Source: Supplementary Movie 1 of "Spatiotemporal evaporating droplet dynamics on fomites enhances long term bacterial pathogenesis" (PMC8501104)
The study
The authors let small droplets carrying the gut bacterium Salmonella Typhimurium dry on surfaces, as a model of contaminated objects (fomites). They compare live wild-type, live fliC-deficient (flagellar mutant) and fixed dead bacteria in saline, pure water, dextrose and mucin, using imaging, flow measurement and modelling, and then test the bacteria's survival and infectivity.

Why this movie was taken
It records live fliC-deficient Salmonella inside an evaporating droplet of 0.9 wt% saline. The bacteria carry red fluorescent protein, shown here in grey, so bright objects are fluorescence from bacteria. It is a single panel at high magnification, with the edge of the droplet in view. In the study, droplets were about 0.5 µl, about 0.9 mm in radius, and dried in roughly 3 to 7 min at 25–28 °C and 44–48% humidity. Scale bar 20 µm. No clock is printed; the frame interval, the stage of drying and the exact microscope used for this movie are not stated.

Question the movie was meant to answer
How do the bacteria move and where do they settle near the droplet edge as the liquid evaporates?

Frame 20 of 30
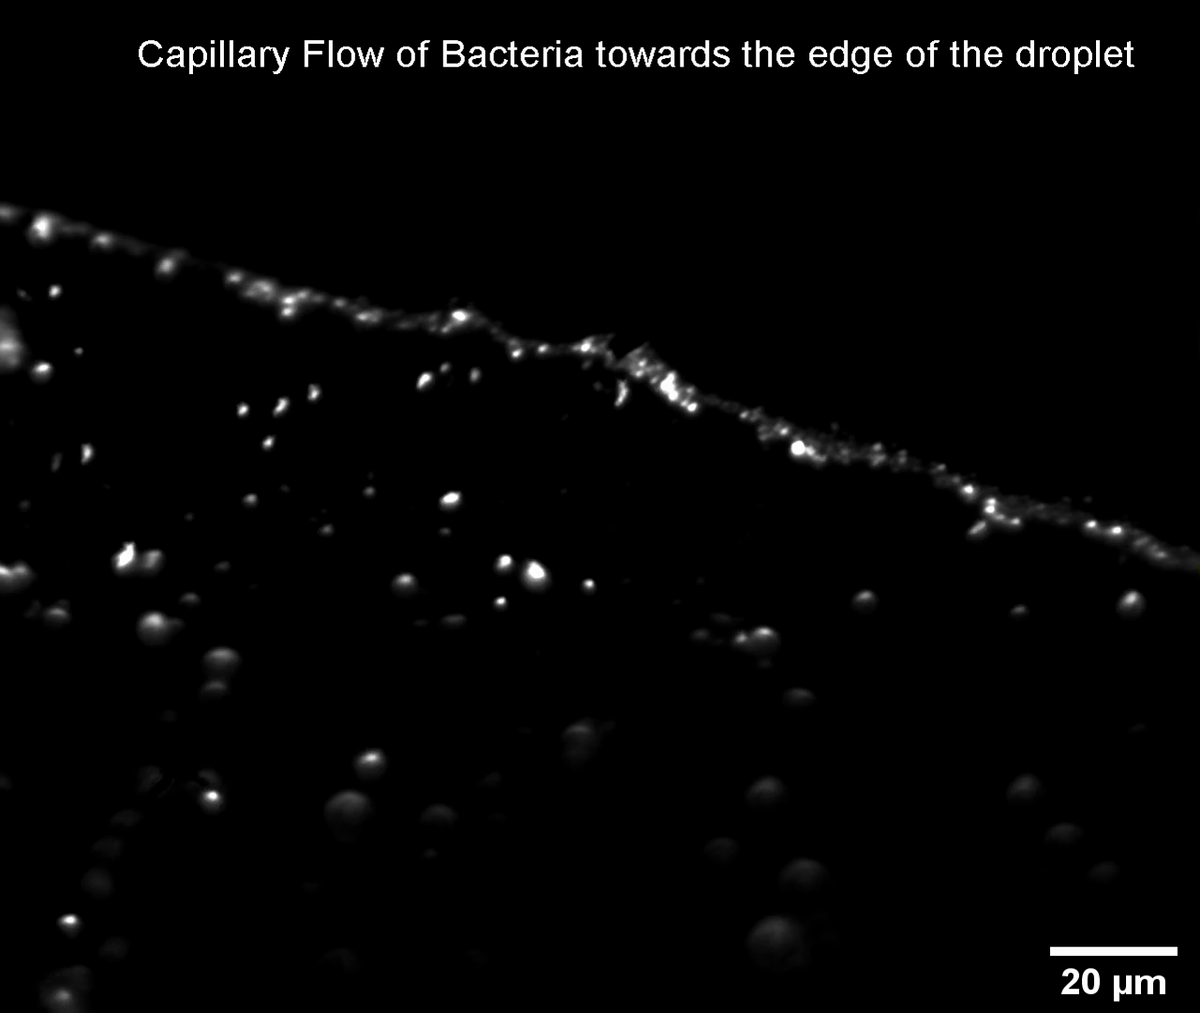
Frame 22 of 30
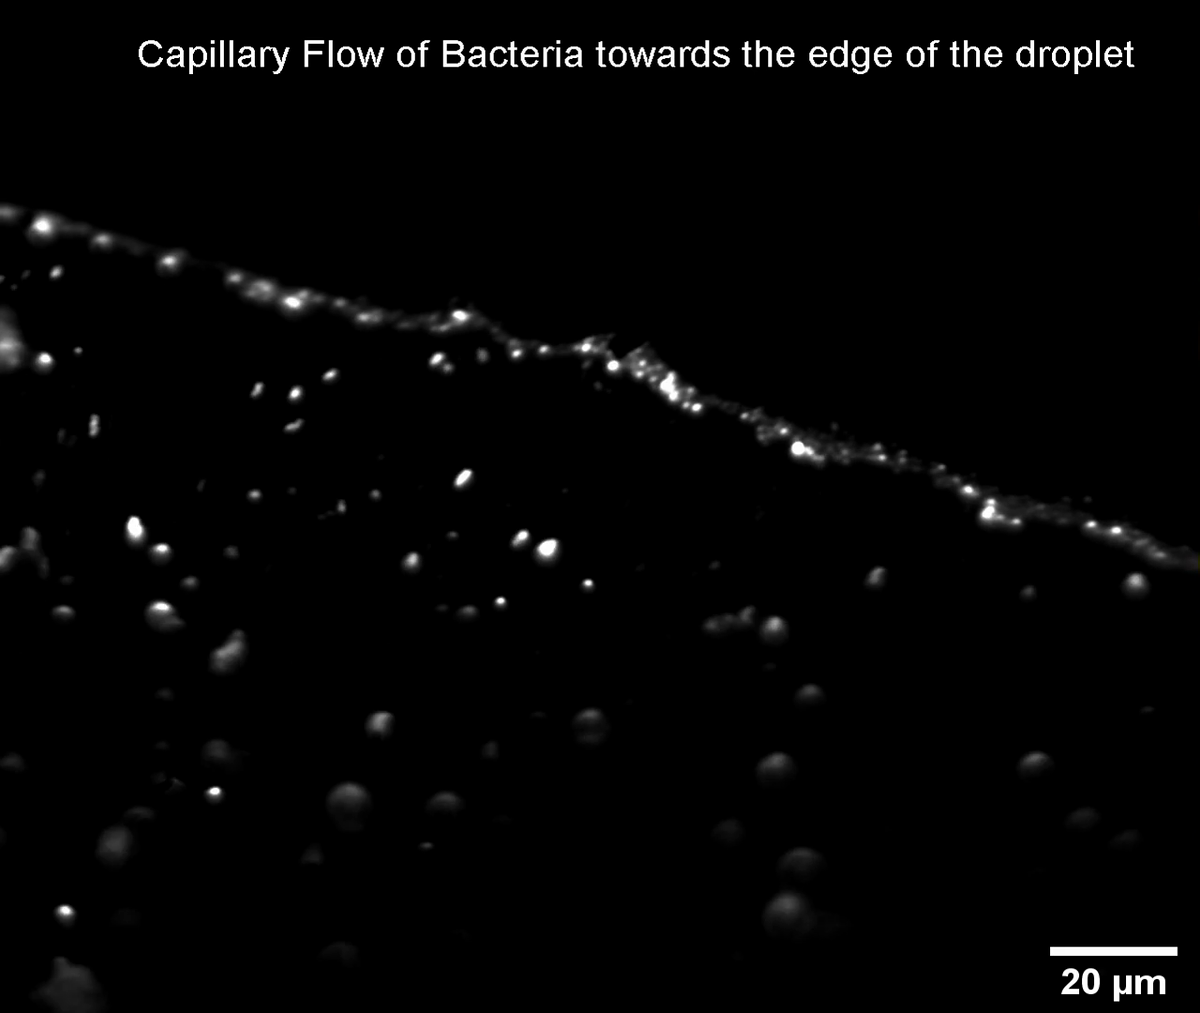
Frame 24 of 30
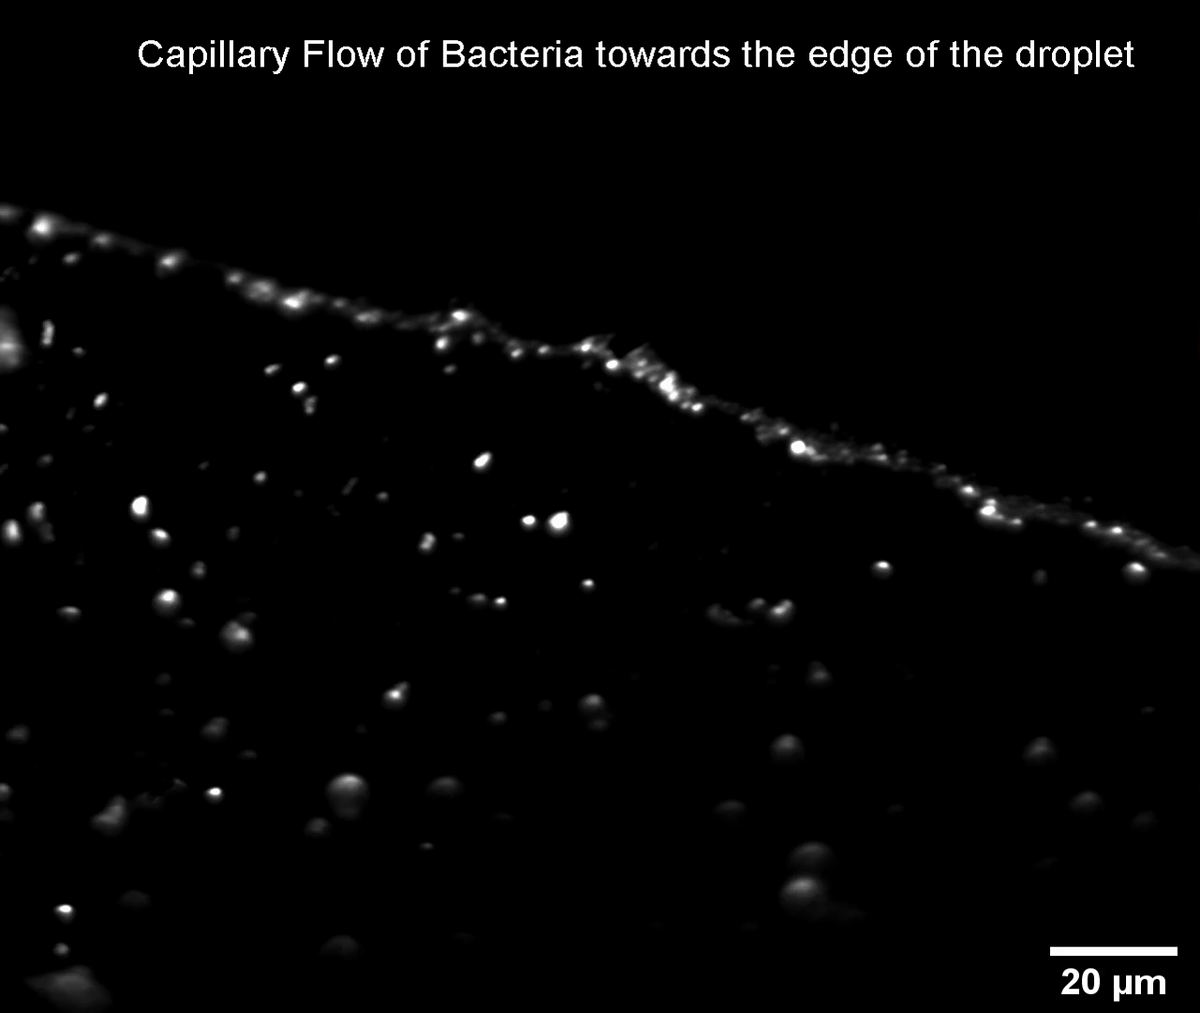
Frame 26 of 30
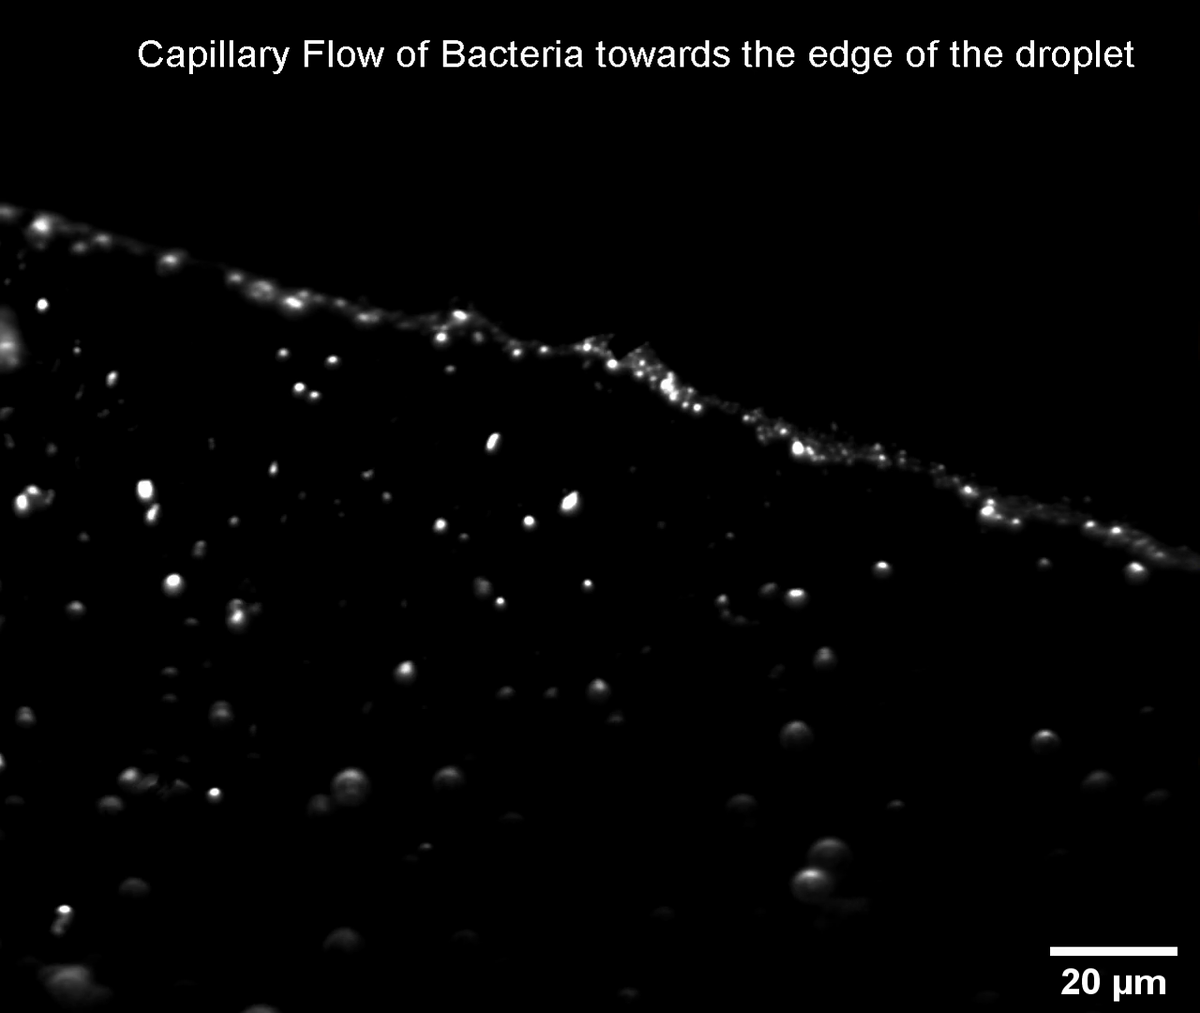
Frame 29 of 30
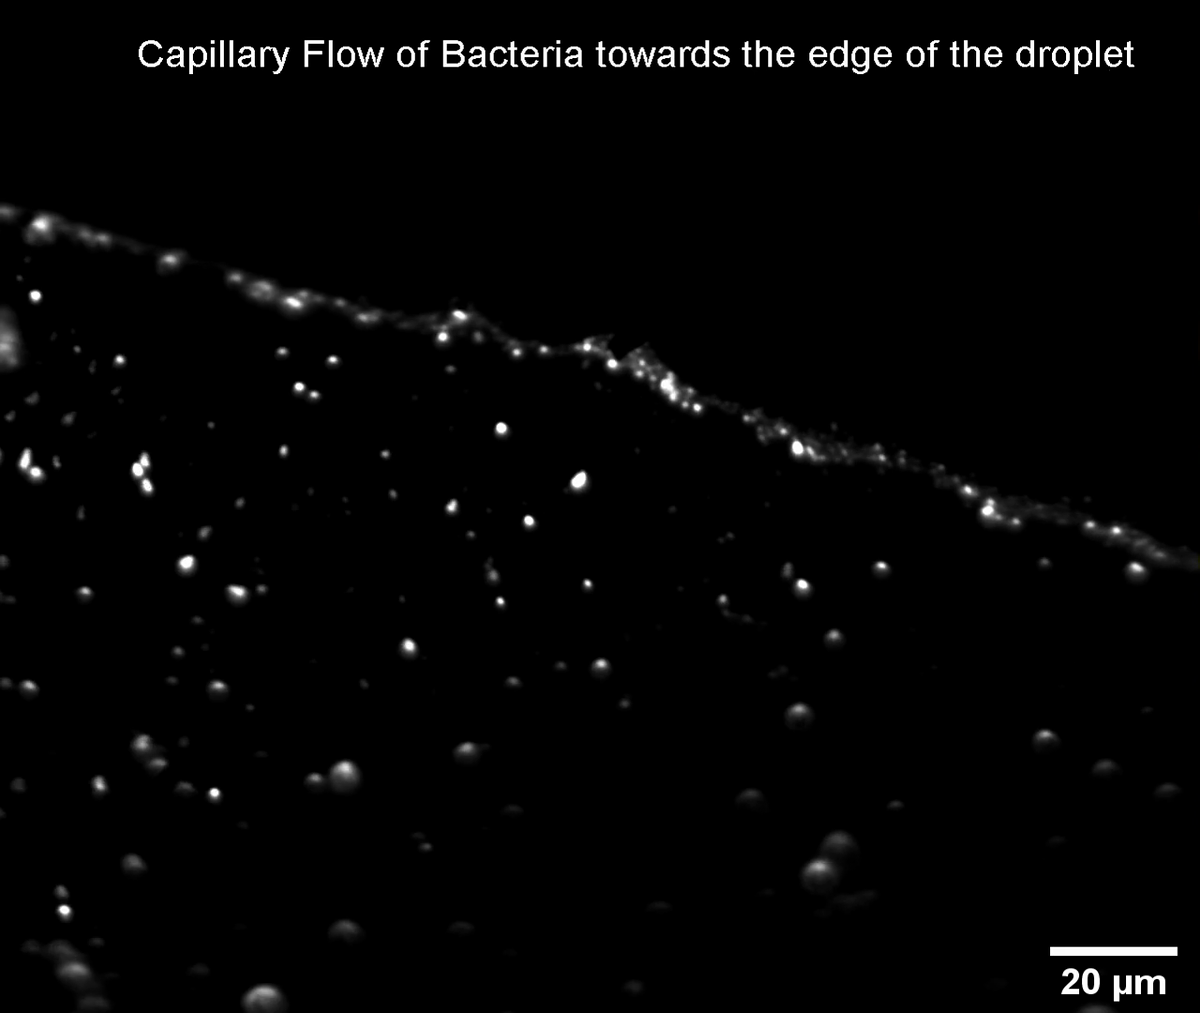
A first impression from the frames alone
Rods turn into compact round spots as they stop, possibly standing on one pole. Seen: several cells look elongated while drifting, then become compact, near-round spots in the frame where they stop, and do not move again. The two 40 µm spots are faint rods at frame 19 and round and fixed from frame 20. The bright rod is elongated at frame 27 and round and fixed from frame 28. Inference: a 2 µm rod lying flat should still look like a rod once stopped, so pole-first attachment with the body upright would explain both arrest and rounding. Alternatives are loss of motion smear, entry into focus, or cytoplasm shrinking in concentrated salt. This would be a specific mode of attachment in a drying film, not just passive stranding, in cells lacking FliC.

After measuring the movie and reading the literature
Rounding of stopping bacteria is mostly camera blur
In this drying droplet, most bacteria that seem to turn from rods into dots when they stop were being stretched in the picture by their own movement, so the change is not evidence that they have stood up on one end.

What cannot be tested comes first: the movie has no stated exposure time and no depth information. Smear and posture are both inferred from flat images.

The change itself is seen. Bacteria drifting toward the rim stop one by one. Among 14 arrests found automatically, the image shortens in 12 and goes clearly from rod to round in 8; in 3 the aspect ratio does not fall. The four named cells all do it: the two 40 µm spots drop from 15.6 and 20.8 px to about 8 px in a frame.

The main cause is probably the camera. A small body moving while the shutter is open draws a streak. The decisive comparison is with cells that never stop: 14 of 14 are longer in the faster half of their own track, so the length follows speed and needs no attachment. The faster the cell, the better its long axis agrees with its motion, and when a cell veers its image turns with it (28 tracks, 0 of 2000 shuffles as high). Smearing the resting spot along its path over one frame interval predicts moving length better than no smear in 7 of 7 cells and 28 of 30 frames. In the two dim 40 µm cells, total light is kept on stopping while the peak rises two- to threefold.

Several measurements go against a complete smear account. Peaks are brighter than full-interval smear predicts in 14 of 22 usable frames, and the rimward rod is longer than predicted in 5 of 5. Before arrest, the axis lay within 30° of motion in only 9 of 14. One slow cell stayed elongated off its path and later rounded while moving faster. Slow cells were not shown to be as round as arrested ones (p=0.29). So real rod shape, turning and focus also contribute in some cells.

Resting spots in seven fitted cells are about 1 µm across and nearly round, shorter than a textbook Salmonella rod; flat rods are resolved in Movie 3 under different optics. Upright cells, short cells and blur with display saturation cannot be separated. No other movie offers a comparable arrest.

The paper reports turning in the plane within 5 µm of the rim and outward saline flow, not this rounding. The nearest work opened already states that a vertical E. coli looks spherical in 2D; upright attachment in flow is established in Caulobacter. My verdict covers these tracked cells of this one movie: observation confirmed, standing-up not supported, mostly an imaging artefact.

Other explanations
(a) Upright pole attachment at arrest: about 5% as cause of the rounding. For: resting spots in 7 of 7 fitted cells are only 0.93-1.27 µm wide at half maximum, shorter than a textbook 2 µm rod, and Movie 3 resolves flat rods under different optics. Against: length tracks speed in 14 of 14 cells that never stop. Untested: no z data.
(b) Entry into focus: probably contributes (about 70%). Right spot's minor axis fell from 14.3 to 8.4 px and peak rose from 38 to 77 before arrest. Does not explain alignment with motion.
(c) Real rod shape or turning in flow: contributes in at least some. Track 142 kept aspect ratio about 2 at 3-4 px steps, often 20-30° or more off its motion, then fell to 1.4 while moving faster: one clear case that smear does not explain and that needs no arrest. The rimward rod's excess length fits this too.
(d) Shrinkage in concentrated salt: under 3%; change takes one or two frames at the stop.
(e) Tracer beads (860 nm): about 2%; Methods say beads were used without bacteria, and brightness varies several-fold.
(f) Short cells lying flat, rounded by optics and saturation: a plausible reason for the resting shape; cannot be separated from upright cells here.

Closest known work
PMC6553751 (opened), nearest: E. coli tracked on glass; says a cell standing vertical on one pole projects as an effectively spherical cell. Same image ambiguity; no drying droplet. PMC6581867 (opened): Caulobacter Tad pili pull attached cells upright in flow within seconds, shown by xz projections; different organism and machinery. PMC5856753 (abstract only): polar adhesion in E. coli and Pseudomonas. PMC11368818 (abstract only): widefield optics distort apparent bacterial size. PMC8501104 (source, opened): edge rotation only. Left as new: nothing established; only the untested possibility of upright resting ΔfliC Salmonella in a drying film.

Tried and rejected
(1) Slow vs arrested cells: no significant difference, small samples, cannot show equality. (2) Smearing a template clipped at display white: under-predicted bright cells and the script stopped before its summary; replaced by a fit to unsaturated flanks. (3) Same event in Movies 2 and 3: static-object shapes mixed, no tracked arrest. (4) Using arrested objects of aspect ratio 1.4-1.9 as proof of flat rods: dropped, several are clipped defocused discs or touching pairs (a check picture). (5) Reading a 36 px streak as too long for a cell: dropped as supporting evidence, since blending of two cells was not excluded.

